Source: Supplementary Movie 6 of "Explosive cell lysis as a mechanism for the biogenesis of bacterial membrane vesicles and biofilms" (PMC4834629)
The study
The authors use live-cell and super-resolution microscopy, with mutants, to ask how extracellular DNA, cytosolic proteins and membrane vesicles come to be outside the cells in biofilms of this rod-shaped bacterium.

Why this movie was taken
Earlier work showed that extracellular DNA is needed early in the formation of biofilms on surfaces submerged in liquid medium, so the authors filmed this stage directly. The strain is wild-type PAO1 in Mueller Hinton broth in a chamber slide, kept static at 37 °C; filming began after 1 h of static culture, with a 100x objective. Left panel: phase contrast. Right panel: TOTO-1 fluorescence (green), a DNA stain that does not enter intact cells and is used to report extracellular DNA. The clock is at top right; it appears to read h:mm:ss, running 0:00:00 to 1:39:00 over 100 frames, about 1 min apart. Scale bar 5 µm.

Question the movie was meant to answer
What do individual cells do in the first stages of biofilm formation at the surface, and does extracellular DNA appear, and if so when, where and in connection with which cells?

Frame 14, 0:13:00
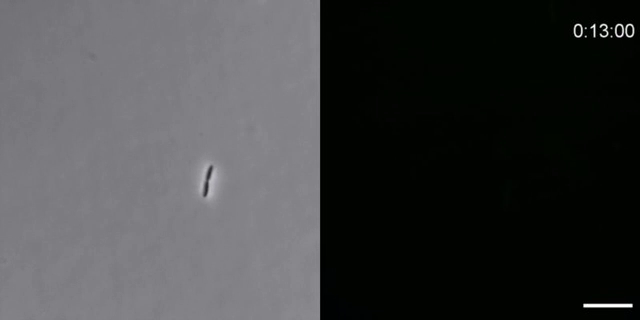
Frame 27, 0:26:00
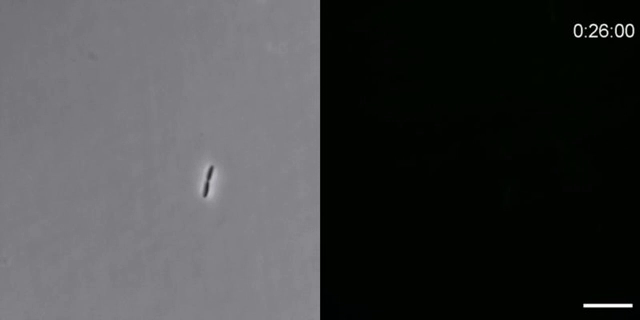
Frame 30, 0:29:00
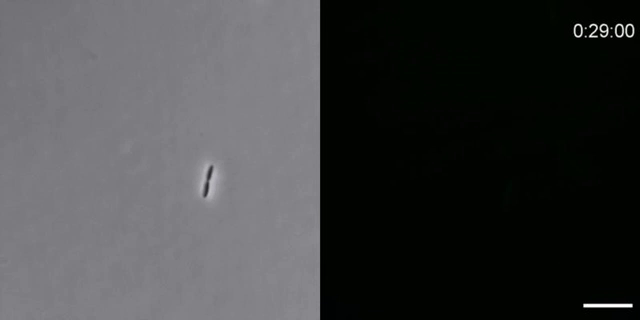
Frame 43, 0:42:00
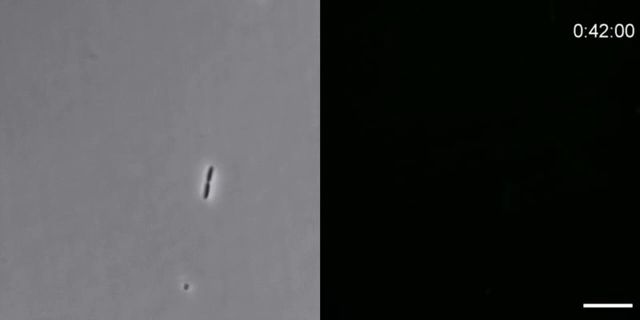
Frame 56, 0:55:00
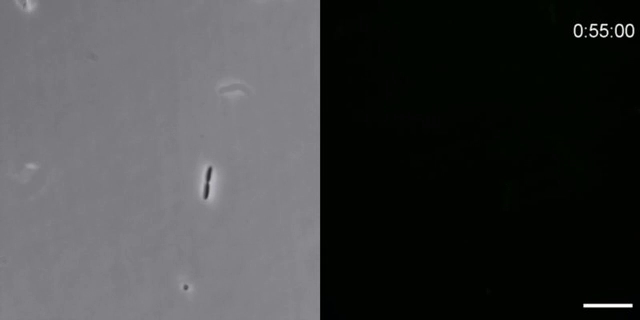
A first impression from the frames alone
The cell that lyses had been held at a constricted, barely growing stage for about an hour. Seen: the mid-cell waist is clear by 0:13 and is no deeper at 1:10, and the cell lengthens by only a few per cent. Known: this species in rich broth at 37 °C would usually grow and separate well within that time. Inference: the cell was stressed or division-arrested long before its wall failed, so commitment to lysis may precede the burst by tens of minutes. It is also possible that a poorly growing or light-damaged cell was the one to die. Other focused rods left too soon to serve as controls.

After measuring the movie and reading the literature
A half-divided cell stalled before it burst
In one of one cell followed to its death, a settling bacterium stayed pinched in the middle and lengthened by only about 4% over 57 minutes before it rounded and burst, but with no surviving attached cell to compare, the cause of the stall and its link to bursting are untested.

The tests that the interpretation needs could not be run: no attached survivor stays in view, no light control was filmed, and this cell carries no stress or pyocin reporter. The result is therefore one cell of one.

That cell settles early. It is already pinched at frame 6, while tethered, and lies flat from frame 12. From frame 14 to 71, 57 minutes by the clock, its length goes from 3.15 to 3.28 µm, about 4%, and its waist stays about 0.17 µm wide with no net deepening. Artificially stretched images were read correctly, so ordinary growth would have been seen. Some measurements speak against a complete standstill: area rises 13%, integrated darkness about 15%, and waist darkness varies. The first reader's observation nevertheless stands.

Between 1:10 and 1:11 both lobes become one sphere, which bursts between 1:14 and 1:15. The lobes had thus not come apart; whether an inner septum had closed cannot be seen. It stayed round for at least 3 minutes, whereas 86% of the source's round cells, in another strain and setting, lasted under one, so it may not be typical. Green signal over the rod rises slightly before rounding and strongly in the sphere; compressed video allows no firmer reading.

Near-arrest before wall failure is seen. Its cause, and early commitment to lysis, are untested. The source finds that fluorescence imaging raises explosion frequency, and blue-violet light at similar intervals stops growth in other bacteria. Against light as sole cause, pinching and slow growth are there within the first minutes. Against a filament-forming SOS block, the cell does not elongate. The other movies opened (1, 3, 4, 5) are too short to test any of this.

The general idea is in the source: 33 of 156 rounding cells were clearly dividing, some perhaps blocked, with a suggested RecA link. Equally, 123 of 156 were not clearly dividing, so a waist is no general precursor. In what I read the paper gives no duration. Figure 4a shows this very cell at '10, 14 and 16 min'; the matching frames are at 1:10, 1:14 and about 1:15, so the earlier hour is not displayed. Later work shows pyocin-reporter rise before explosive lysis in a mutant and septation and spheroplasts under levofloxacin.

What is left as new is a duration for one cell and a caution about the figure's time labels. Tracking many attached cells with a pyocin reporter and graded light would decide.

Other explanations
1) Light arrest, about 0.4. For: about 70 exposures at about 1-min spacing; the source reports more explosions with fluorescence; blue-violet light at 1-min intervals halts growth in B. subtilis, and in C. crescentus. Against: constricted by frame 6 and already slow from frame 14, after few recorded exposures; dose not given in the Methods read; green (YFP) excitation largely spared growth in that study. 2) SOS/pyocin programme begun earlier, about 0.3. For: source reporter and recA data; xerC-mutant cells brighten progressively before lysing. Against: no reporter here; SOS division block usually gives long filaments (established knowledge) and this cell neither elongates nor is long (3.3 µm, near the lysing-rod median in Fig. 1g). 3) All cells slow (oxygen, dye, static culture) or this one simply sick, about 0.25: no attached control excludes it. 4) Measurement or clock error, about 0.05: the stretch test, the legend's unit of minutes and Fig. 4a's 4-min rod-to-round interval argue against. 5) Two separated daughters merely touching: disfavoured by the single sphere, but closed inner membranes within a shared envelope are not excluded.

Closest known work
Nearest: PMC4834629 (source, opened): same cell and the same idea, division block before lysis; it gives snapshots and counts but, in what was read, no duration. What is left as new: a 57-min duration for one cell. PMC8609362 (passages read): P. aeruginosa PA14 xerC-mutant time-lapse; pyocin reporter rises until explosive lysis, spherical intermediates, incompletely separated chains; differs in mutant and agarose pads, and the passages give no waist-arrest time. PMC10896071 (passages read): levofloxacin-treated PAO1/PA14 show filamentation, septation and spheroplasts before explosive lysis; spheroplasts and explosive lysis are recA-dependent; differs by drug and stationary phase. PMC7193368 (passages read): blue-violet excitation halts growth; other species, no lysis programme. PMC8131026 (passages read): holins and Lys-dependent eDNA in submerged biofilms; no growth history in the passages. PMC4353708 (abstract opening only, not opened): single-cell colicin E2 expression and release.

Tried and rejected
Rod-to-sphere volume conservation: phase-contrast widths gave 0.17-0.29 µm3 for the rod and about 0.6 µm3 for the sphere. Taken literally this contradicts simple conservation; widths near the optical limit make it unreliable, so it supports nothing. Same-position green measurement was dropped because the panels are offset about 20 px; an offset mask was used. Other focused rods as controls: apparent lengths 1.8-2.8 µm, in single or adjacent frames, no growth rate. A shorter clock unit was considered and rejected from the legend and Fig. 4a. The script in a check failed and was rerun as a check.

